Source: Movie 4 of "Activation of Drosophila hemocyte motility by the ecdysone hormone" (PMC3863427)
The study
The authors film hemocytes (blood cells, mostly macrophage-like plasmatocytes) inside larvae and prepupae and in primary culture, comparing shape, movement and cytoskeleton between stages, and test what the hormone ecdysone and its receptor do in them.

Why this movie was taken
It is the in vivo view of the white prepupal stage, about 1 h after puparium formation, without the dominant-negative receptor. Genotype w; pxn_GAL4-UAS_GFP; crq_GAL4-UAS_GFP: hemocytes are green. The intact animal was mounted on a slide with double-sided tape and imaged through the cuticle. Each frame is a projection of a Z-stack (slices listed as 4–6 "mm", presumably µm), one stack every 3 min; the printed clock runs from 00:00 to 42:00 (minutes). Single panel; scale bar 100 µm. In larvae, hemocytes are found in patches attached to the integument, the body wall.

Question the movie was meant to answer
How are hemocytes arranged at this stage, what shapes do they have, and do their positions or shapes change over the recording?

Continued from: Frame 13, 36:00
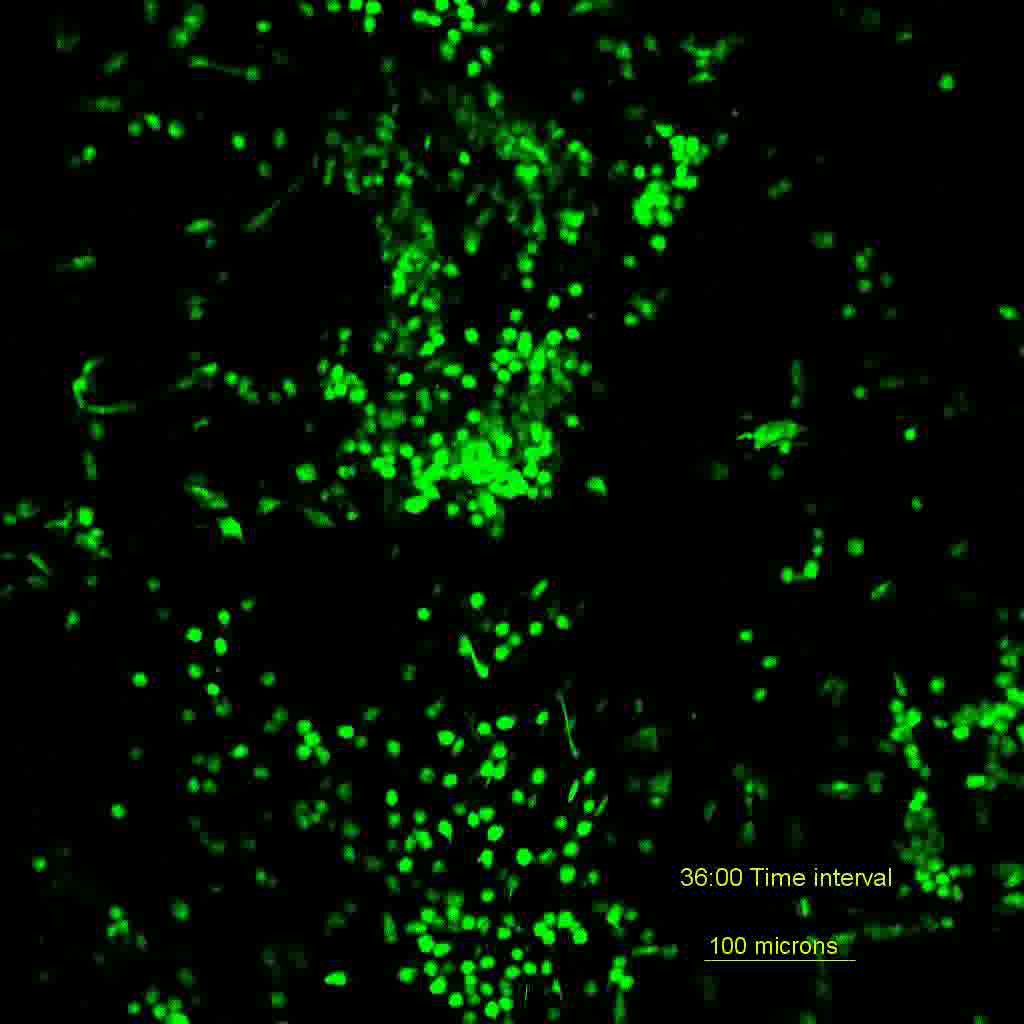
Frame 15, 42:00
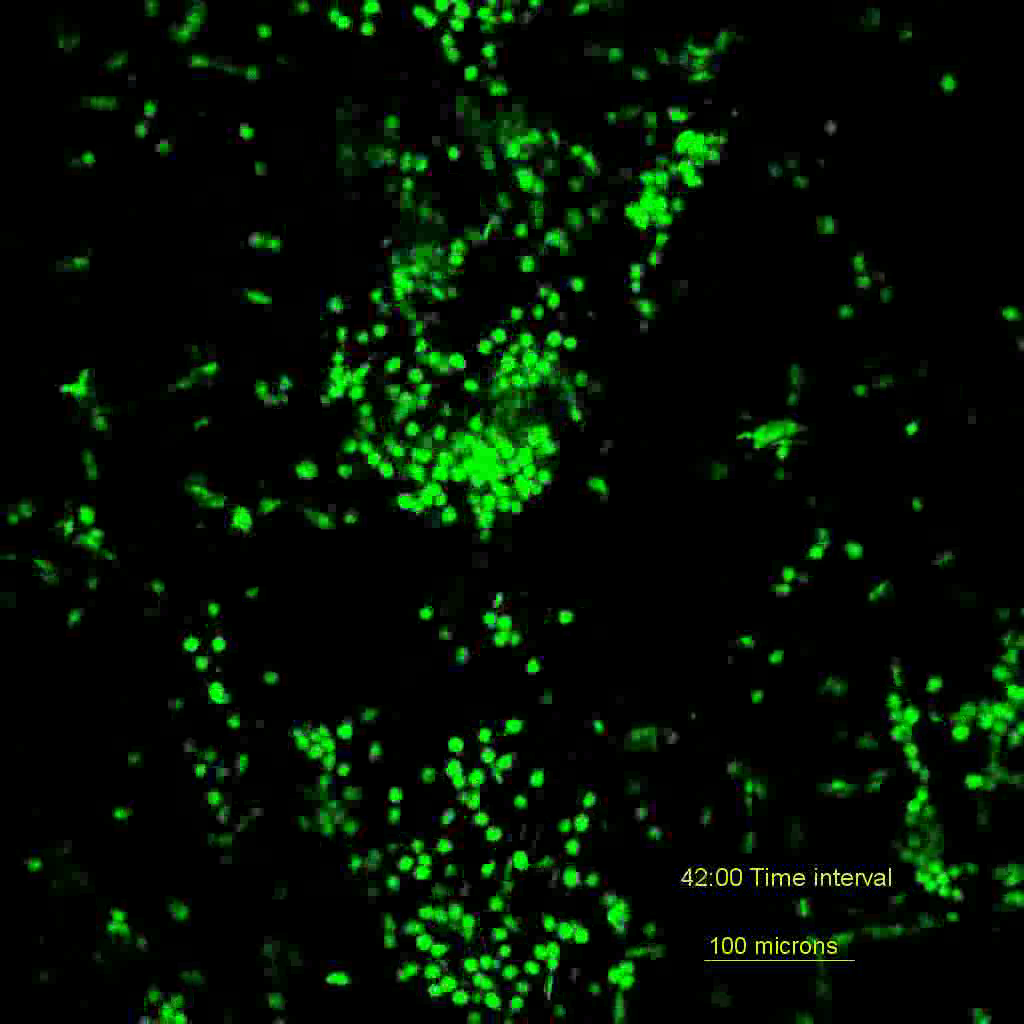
The midline hemocytes end the recording still exchanging. Both lanes ahead of the packed cluster nearly empty by 39:00, then dim bands and scattered cells return along much the same paths by 42:00, while the cluster keeps its density throughout. This recurrence supports repeated transport, probably by hemolymph, with partial trapping in the cluster. The midline pool is as dense overall as at the start, but the tightly packed area, about 14,000–18,000 µm² up to 15:00, has stayed near 10,000–14,000 µm² since 18:00, so the patch has loosened without clearly dispersing. The long sliver behind it is gone by 39:00, as expected of a passing cell.

On the flank, the curved profile that came from the strand becomes compact and angular beside the round cell by 39:00 and stays so, as expected of a cell that has arrived and drawn in its tail. The angular cell moves roughly 10 µm, mostly in the first 3 min, then rounds slightly, while neighbouring spindles stay; crawling remains likely. The cells of the marginal clump stay apart.

So about 1 h after puparium formation, the midline patch is loose and mobile and most hemocytes remain round, while on one flank a few cells crawl at about 1–3 µm/min and one small clump has come apart.

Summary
Hemocytes about 1 h after puparium formation behave as two populations, a weakly held pool that probably moves with hemolymph and a minority attached to the body wall, a few of which crawl. From 00:00 a dense, probably midline cluster sits among scattered round cells. The pool had rearranged by 03:00, refilled by 09:00, and kept gaining and losing cells. Transient clumps or lanes formed on one side of the cluster at 18:00 and 36:00, and faint bands recurred there at 12:00–15:00, 21:00, 27:00–30:00 and 42:00. The cluster's densely packed end persisted, and some cells there held their places for several frames, so loose retention coexists with exchange. The midline pool kept its overall density, but the tightly packed area was smaller after 18:00 than before it, so the patch loosened somewhat. Laterally, several spindles and a small spiky group stayed close to their places throughout. On one flank, a small marginal cell advanced until about 15:00, an angular cell from about 18:00, and a cell body travelled along a long strand, with the tail behind it gone by 33:00. A compact clump at the margin splayed open at about 18:00–24:00 and had come apart by 36:00. No general spreading developed. "Ahead" and "rear" in my notes assume a body orientation that the movie does not establish.

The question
The movie answers this partly. Hemocytes form loose, poorly bounded groups with many single cells between them. Between consecutive frames, and after allowing for chance, about 10% of cells ahead of the cluster, 40% in its packed end and 65–75% laterally keep their position within 3 µm. Most cells are round in all frames; a minority are spindle-shaped, angular or branched. Lasting changes of shape or place that can be followed are confined to a few flank cells. Three-minute sampling prevents tracking most midline cells and separating crawling from flow, and heavy compression in late frames would hide fine protrusions. The study's movies of a larva and of a prepupa with blocked receptor show compact patches whose pattern is much steadier (correlation between 3 min frames mostly 0.75–0.95 and above 0.9, against 0.5–0.7 here). This fits loosening that depends on ecdysone, but each is one animal. In other work, patches are still visible at 1 h and largely dispersed by 4 h, through active migration that needs ecdysone receptor function [PMC3812043]. This recording probably catches the start of that process.

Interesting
1. The cluster keeps its place while surrounding cells exchange, and bands recur along similar paths beside it. Flow near the dorsal vessel may deliver cells to an adhesive or sheltered site. Exchange is fairly certain, but the route is a guess. Photoconverting cluster cells, imaging at several frames per second with a labelled heart, and then arresting the heartbeat would test it.

2. One angular cell moves roughly 35 µm between 18:00 and 42:00 past stationary spindles, and a cell body on the nearby strand covers a similar distance between about 06:00 and 33:00. Some hemocytes may start crawling before most do. I am fairly confident about the angular cell and moderately so about the strand, which could be several cells. Sparse membrane and actin labelling, with and without Rac or ecdysone receptor function, would help.

3. Two small lateral groups behave differently. One with thin projections stays within about 8 µm of its place for 42 min, while another, at the margin, splays into elongated cells and comes apart. The first may be anchored at a peripheral neuron or muscle attachment, and the second may have lost adhesion earlier. Both outcomes are clear, but the causes are speculative. Co-labelling those tissues and an adhesion reporter, and ablating the neurons, would test it.

